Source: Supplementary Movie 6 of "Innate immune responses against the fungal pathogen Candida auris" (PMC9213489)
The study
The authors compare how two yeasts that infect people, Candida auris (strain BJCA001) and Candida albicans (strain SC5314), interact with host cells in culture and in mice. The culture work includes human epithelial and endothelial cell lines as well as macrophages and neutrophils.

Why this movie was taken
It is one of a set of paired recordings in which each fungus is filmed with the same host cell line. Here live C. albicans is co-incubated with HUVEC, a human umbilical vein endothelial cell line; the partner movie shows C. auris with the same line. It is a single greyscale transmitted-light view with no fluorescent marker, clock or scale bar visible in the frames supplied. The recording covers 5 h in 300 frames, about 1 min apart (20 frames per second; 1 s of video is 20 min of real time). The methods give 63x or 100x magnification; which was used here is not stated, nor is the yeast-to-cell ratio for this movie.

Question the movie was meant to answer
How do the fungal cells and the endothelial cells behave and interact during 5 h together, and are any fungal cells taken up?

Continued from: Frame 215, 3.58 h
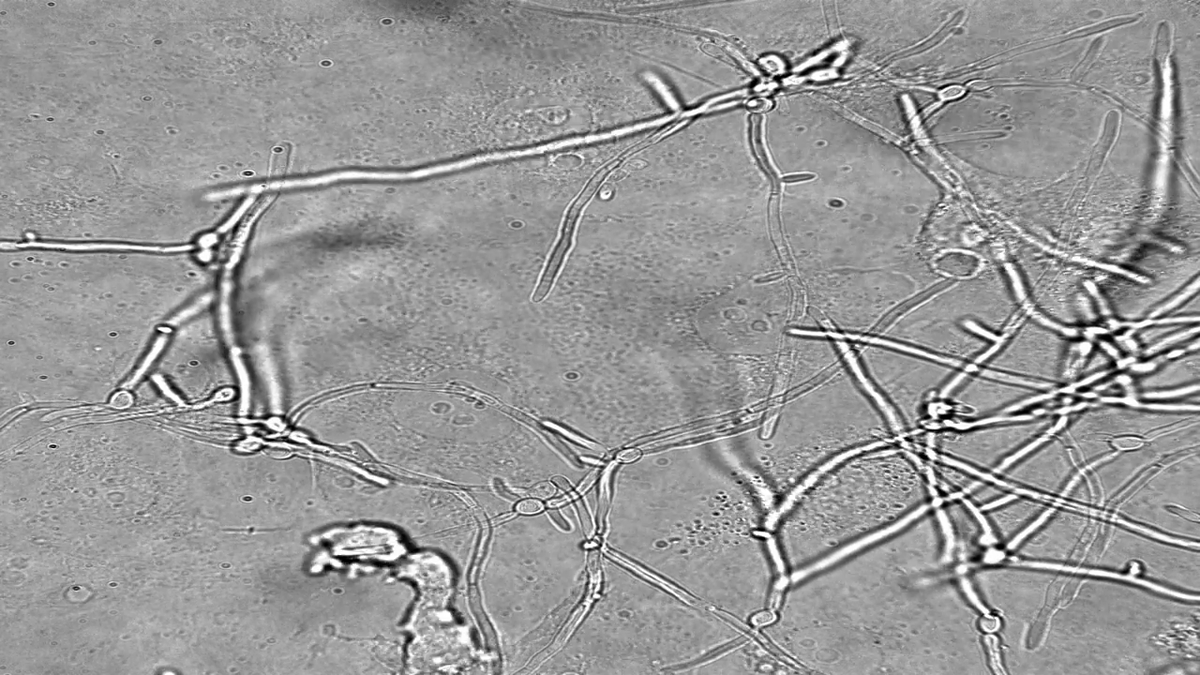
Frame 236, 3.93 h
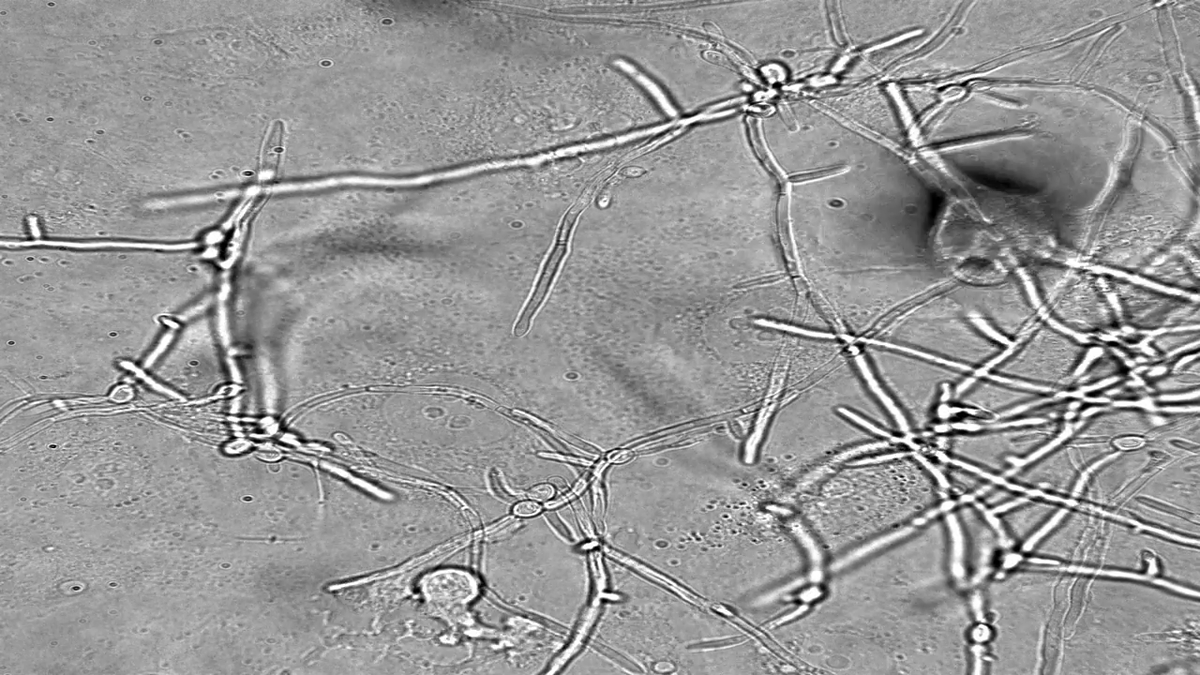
The second dividing endothelial cell is partly respreading, but with an unusual geometry. By 3.65 h a smooth round body stands between its upper and lower lobes. The upper lobe flattens from about 3.81 h until its edges nearly vanish, and the lower one thins irregularly, while the sphere stays thick and joined to the lower material. Returning adhesion and falling cortical tension would explain the flattening. Only one plate was seen, so the sphere and lower material are more likely one slow daughter than products of a multipolar division, though a large bleb is possible. A hypha now lies clear where the upper lobe stood.

*C. albicans* tips continue at the earlier pace, about two mother-cell lengths on the longest upper hypha, and lateral branches lengthen. Filaments over the granular central cell shift passively.

The retracted upper-right endothelial cell keeps its concave margin and its long-standing clear body. The hypha that reached this body no longer has a visible end at its edge: faint lines in the same direction cross it from about 3.7-3.8 h, so the tip has probably passed over or under it. That does not show uptake. Drifting material shadows this cell at 3.93 h, so its darkening is not a response.

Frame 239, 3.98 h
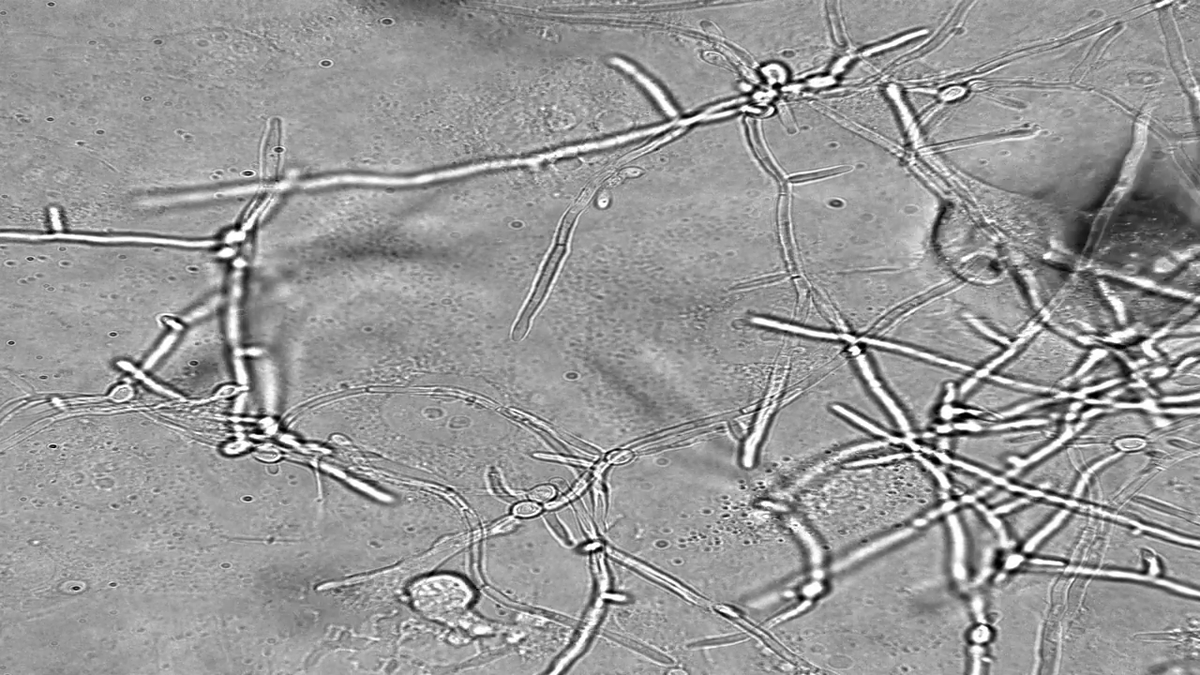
Three minutes bring no change of state, only slow continuation. *C. albicans* tips advance by a fraction of a mother-cell length, on the longest upper hypha and on the filament beside the second dividing endothelial cell, in line with the earlier pace. The left-hand mother cell and its branched filament shift sideways together, branch included, which is again passive movement of a weakly anchored hypha.

As the drifting shadow moves off, the retracted upper-right endothelial cell proves to be intact: its cytoplasm is still granular, its margin concave and its old clear body in place, so the darkening was indeed not a response. Hyphae run along this cell, and one runs up to the clear body, where its tip can no longer be followed. The ring's contrast varies with the passing shadow, so a change in the body itself cannot be inferred. Overlap, indentation or invasion all remain possible, and uptake is undemonstrated.

The round body at the second division shifts slightly but stays thick and joined to irregular, blebbed material, so its respreading remains incomplete.

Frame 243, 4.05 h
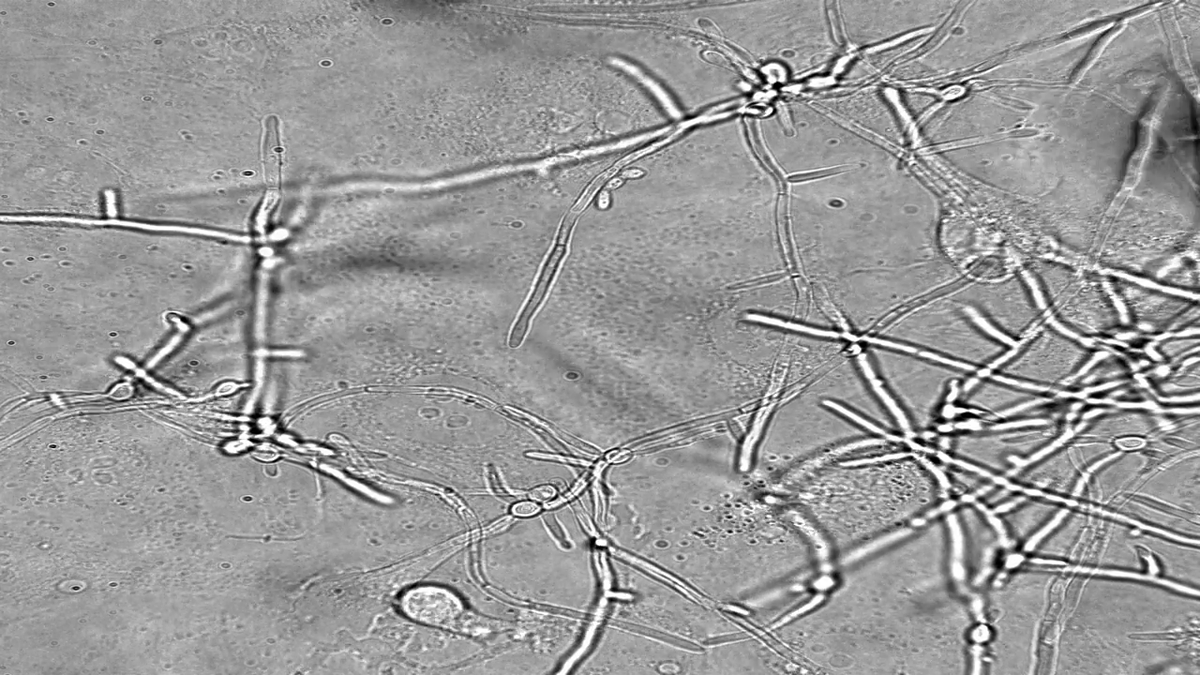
*C. albicans* keeps growing while weakly anchored filaments move passively. The free tip of the hypha beside the ovoid chain gains about a third of a mother-cell length in four minutes, matching the earlier pace. At the left, a mother cell and its filaments slide together toward the centre over several frames. A side branch on the upright filament swings out from a stub into full profile, lengthening far too fast for wall growth, so the filament has probably rotated about its axis. The longest upper hypha tilts further out of focus, and the ovoid chain shows three bodies again, still without hyphae.

At the second division, the endothelial round body changes from a sphere to a teardrop tapering into the attached material, whose blebs lose contrast. This suggests slow respreading, although a shrinking bleb is possible.

The retracted upper-right cell keeps its granules and swelling; its margin softens as the shadow moves, so a change in thickness is unproven. Uptake remains undemonstrated.

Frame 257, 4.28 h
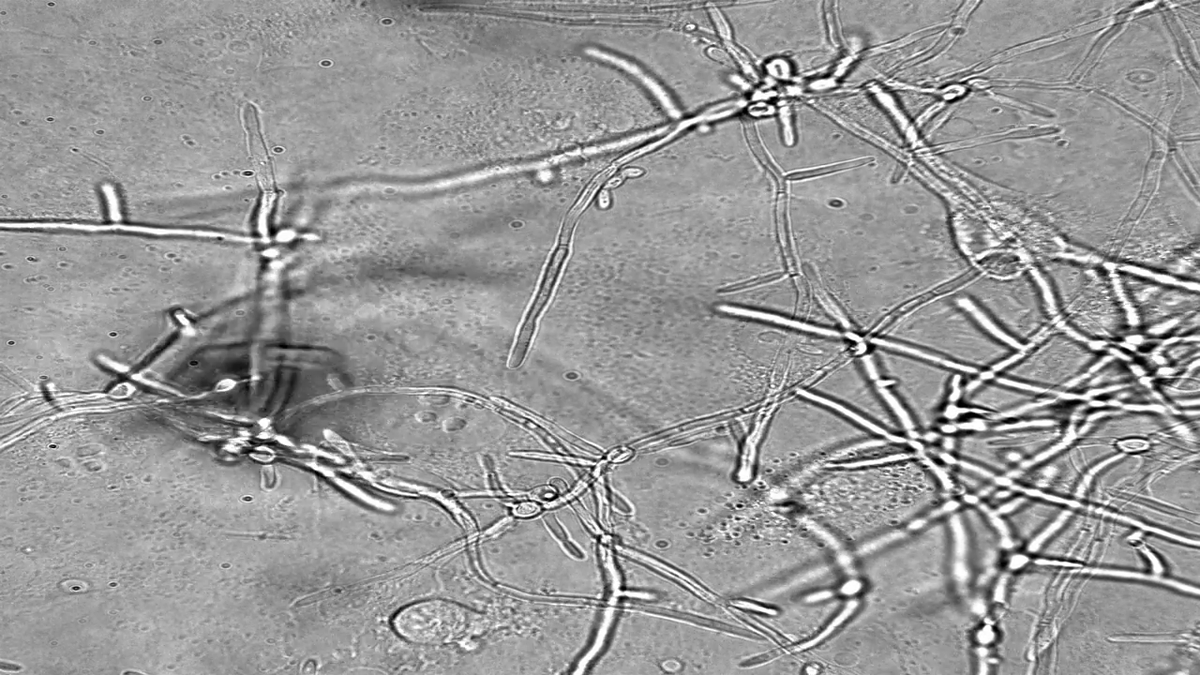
The endothelial body left at the second division now flattens through most of this interval. It goes from a bright, thick teardrop to a low, granular oval without its strong halo, and the blebbed material beside it also thins into granular cytoplasm. Renewed adhesion and falling cortical tension would explain this, so it was more likely a slowly respreading daughter than a large bleb. It remains partly rounded, so recovery is not yet complete.

*C. albicans* tips advance by up to about one mother-cell length in 14 min, a little less on the hypha beside the ovoid chain and about one on several in the dense right-hand network. Crowding there brings no marked slowing. Side branches lengthen too, while the ovoid chain still lacks hyphae.

Rounded bodies stand out beside the longest upper hypha as a travelling shadow passes at 4.25 h and fade by 4.28 h. They occupy the vacuolated endothelial cell that the hypha crosses, so they are its vacuoles briefly thrown into relief, not fungal buds. The shadow now obscures the left filaments, so no movement can be read there.

The retracted upper-right endothelial cell keeps its granules and its clear body; a hypha runs into the edge of that body, but its tip is hidden there. Uptake remains undemonstrated.

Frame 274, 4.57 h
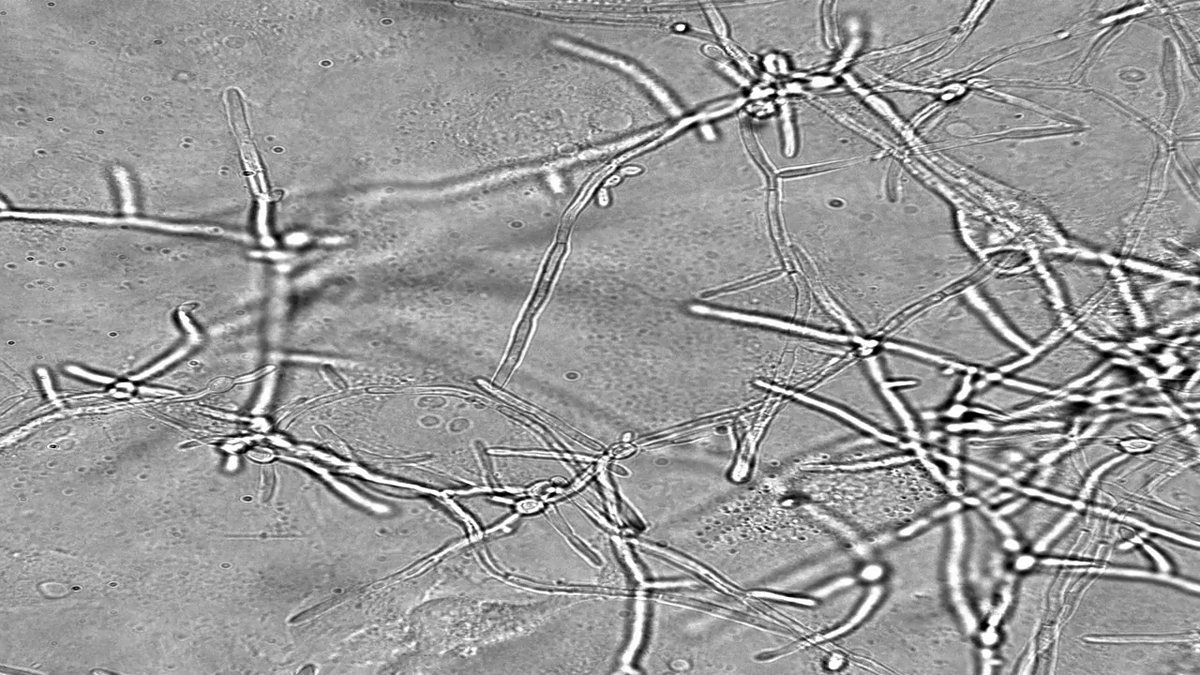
The endothelial body left at the second division now completes most of its respreading. It stays rounded until about 4.38 h, collapses into a low, granular mass by 4.41 h, then stretches by 4.57 h into a thin, tapered cell like the slower daughter of the first division. The former sphere and the ragged material beside it now form one continuous cell, so together they were most likely the second of two daughters; renewed adhesion and falling cortical tension would explain the spreading. Hyphae lie close by without preventing it.

*C. albicans* tips keep close to their earlier pace, including those entering or crossing the dense right-hand network. The hypha beside the ovoid chain and another from the central mother cell have grown until their tips meet, with no clear swerve. The longest upper hypha bears short new branches, so polarity sites are still being added.

With the shadow gone, the left filaments are intact, and the endothelial nucleus beside them keeps distinct nucleoli. The retracted upper-right cell remains granular. By 4.57 h the parallel walls of a hypha can be seen crossing its old clear body and heading into the cell's outline, so this hypha has not been stopped there. Whether it lies over, under or within the cell is unresolved, and uptake is undemonstrated.

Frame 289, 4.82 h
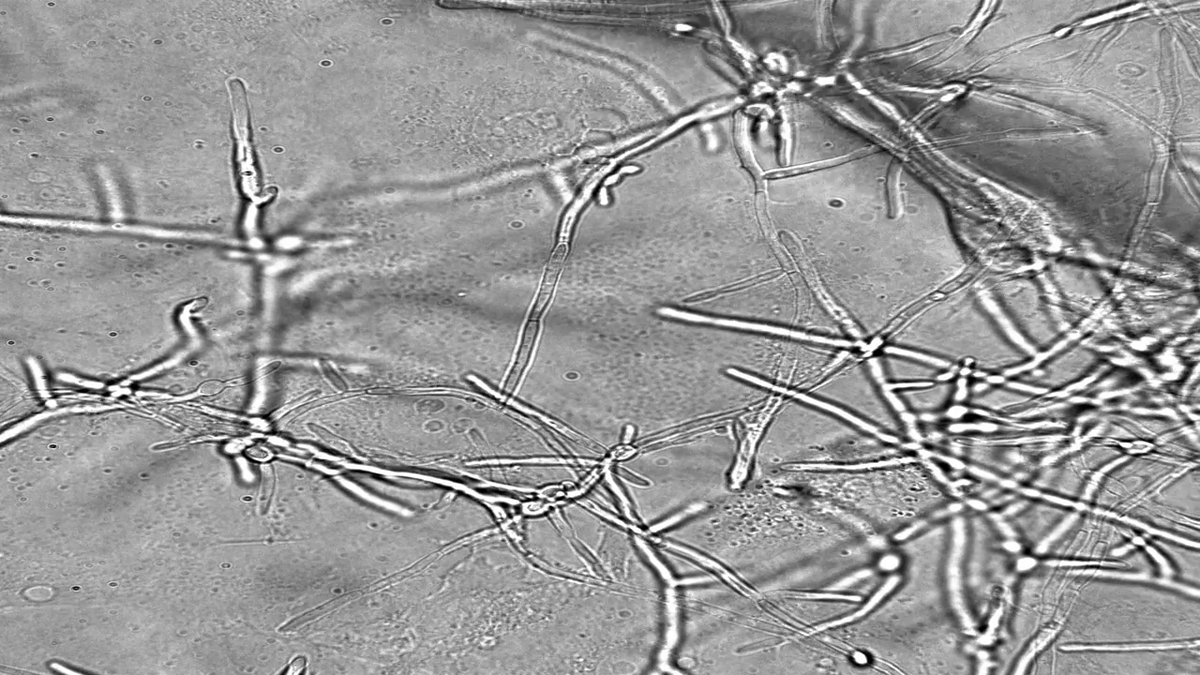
A *C. albicans* hypha now reaches well into the outline of the retracted upper-right endothelial cell. Beyond the cell's old clear body a rounded end in line with this hypha becomes visible from about 4.67 h, two to three mother-cell lengths inside the margin, about where growth at the usual pace since contact at 3.58 h would have carried the tip. It may lie over, under or within the cell, so this is not yet invasion or uptake. The cell's outer margin becomes smoother and sharper from about 4.68 h, before the drifting shadow arrives, suggesting slight further contraction; traction from overlying hyphae or damage could cause this.

Elsewhere growth is uneven. A bright free hypha near the centre gains about one mother-cell length, but the two tips that met now cross and each gains only a third to a half. Neither stops or swerves clearly, and one brightens as if lifting, so tilt may hide part of its growth. The lower central filament drifts passively, and a short branch comes into profile beside it.

The endothelial daughter left at the second division finishes respreading. Its tapered body thins quickly by about 4.68 h, and by 4.82 h it is a faint patch of granules, so adhesion is probably largely re-established despite hyphae beside and across it.

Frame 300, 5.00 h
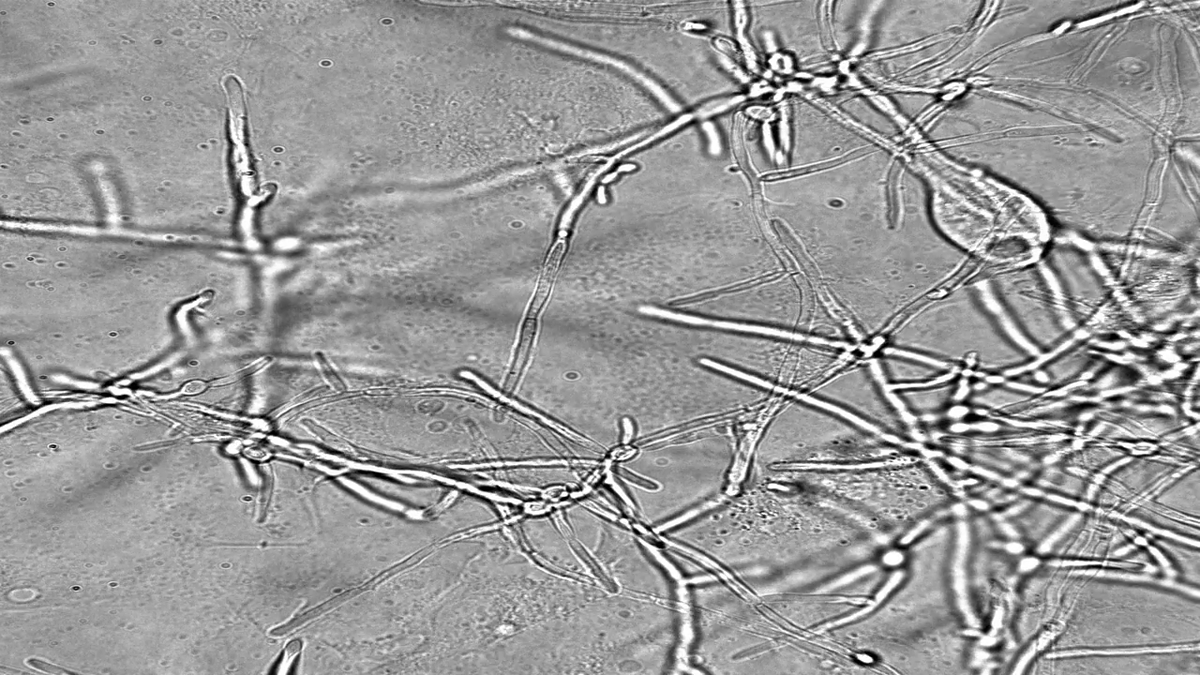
The retracted upper-right endothelial cell now contracts further. Its outline sharpens from about 4.88 h, first around the end bearing the old clear body, and by 5.00 h the cell is a thick, smooth-edged teardrop with a narrowing neck toward the fungal hub. The outline stays sharp after the shadow clears, so this is a real shape change. A hypha runs across the margin, and its walls and rounded tip show clearly through the cell, about two and a half mother-cell lengths inside the outline. That tip barely advances, whereas free tips nearby gain half to three-quarters of a length; contact could be holding it, or bending and tilt could hide its growth.

Actomyosin tension with loss of adhesion would explain the contraction. Damage by hyphae, for example through candidalysin, is possible; in epithelial cells, hyphae push the membrane into pockets and release the toxin there (PMC8755444). Early mitotic rounding is too, though no chromosome plate is visible. The granular contents appear retained, so lysis is not evident.

Short tubes beside the upper hub gain length and contrast gradually, by growth, tilt or both.

Over 5 h, the fungus has built a branching network while endothelial cells divided and respread beneath it. This last cell is the best candidate for hyphal entry, but no engulfing cup is visible and overlap cannot be separated from enclosure.

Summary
*C. albicans* builds a filamentous network over an endothelial layer that keeps working beneath it. Ovoid, budding yeasts at 0.00 h had nearly all formed hyphae by 0.64 h. In other work, warmth and serum drive this switch through cAMP-PKA signalling and Efg1. Growth then stayed at the tips, at about three to six mother-cell lengths per hour on filaments that could be followed, with second tubes by 1.91 h and widespread lateral branching by 3.58 h. Some tips near the centre slowed after about 4.6 h. Many large displacements were passive swings or tilts of weakly anchored filaments.

Most endothelial cells stayed spread. One rounded at about 0.4 h, formed a metaphase plate by 0.85 h, divided, and respread by about 2.1 h. A second rounded by 3.16 h, showed a single plate, divided at about 3.5-3.6 h, and its parts had flattened by 4.82 h. A third, beneath upper-right hyphae, retracted from about 2.91 h and was a thick teardrop by 5.00 h, with its granules retained and no evident lysis.

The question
The movie answers the question partly. It shows the behaviour clearly: fast filamentation (0.00-0.64 h), extension over and beside endothelial cells without obvious slowing on contact (2.29-2.94 h), and a dense branched network by 4.05-5.00 h. Endothelial cells tolerated this well enough to divide and respread. One cell contracted among hyphae by 5.00 h, but without a fungus-free control the cause is unknown.

Uptake is not demonstrated. The best candidate is that contracting cell: a hypha touched it at 3.58 h, and by 4.67-5.00 h the rounded tip lies two to three mother-cell lengths inside its outline. No engulfing cup is seen, and transmitted light cannot separate overlap, invasion and internalisation, so uptake is not excluded. In the partner movie *C. auris* grows as clumps of budding yeast without a hyphal network over the same 5 h, so long filaments reaching across host cells are particular to *C. albicans* here.

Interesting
1. A three-cell ovoid chain never formed hyphae, while nearly all its neighbours did (0.00-5.00 h). It could be dead, quiescent or unresponsive to inducing signals. The observation is fairly secure; the cause is unknown. Viability dye and a hypha-specific promoter reporter such as HWP1 would separate these.

2. The second endothelial division gave two lobes plus a round body (3.65 h). One plate had formed, and the round body later merged with the lower lobe into a single spread cell by 4.57 h, so I read these two as one slow daughter, with moderate confidence, rather than a multipolar division. Histone and tubulin reporters, with and without fungus, would test it.

3. The rounded clear body in the retracting endothelial cell was present from the first minutes, more than 3 h before a hypha touched it, so it is probably a pre-existing vacuole and not a response to that hypha. A neighbouring cell, and endothelial cells in the *C. auris* movie, carry similar bodies from the start. What follows hyphal arrival is the tip inside the cell's outline and its apparent stall as the cell contracts (4.67-5.00 h). Entry, indentation or simple overlap could explain this; the tip's position is fairly secure, the stall less so. Confocal imaging with membrane and actin markers, inside-outside fungal staining, and *ece1* (candidalysin) and *als3* mutants would test it.

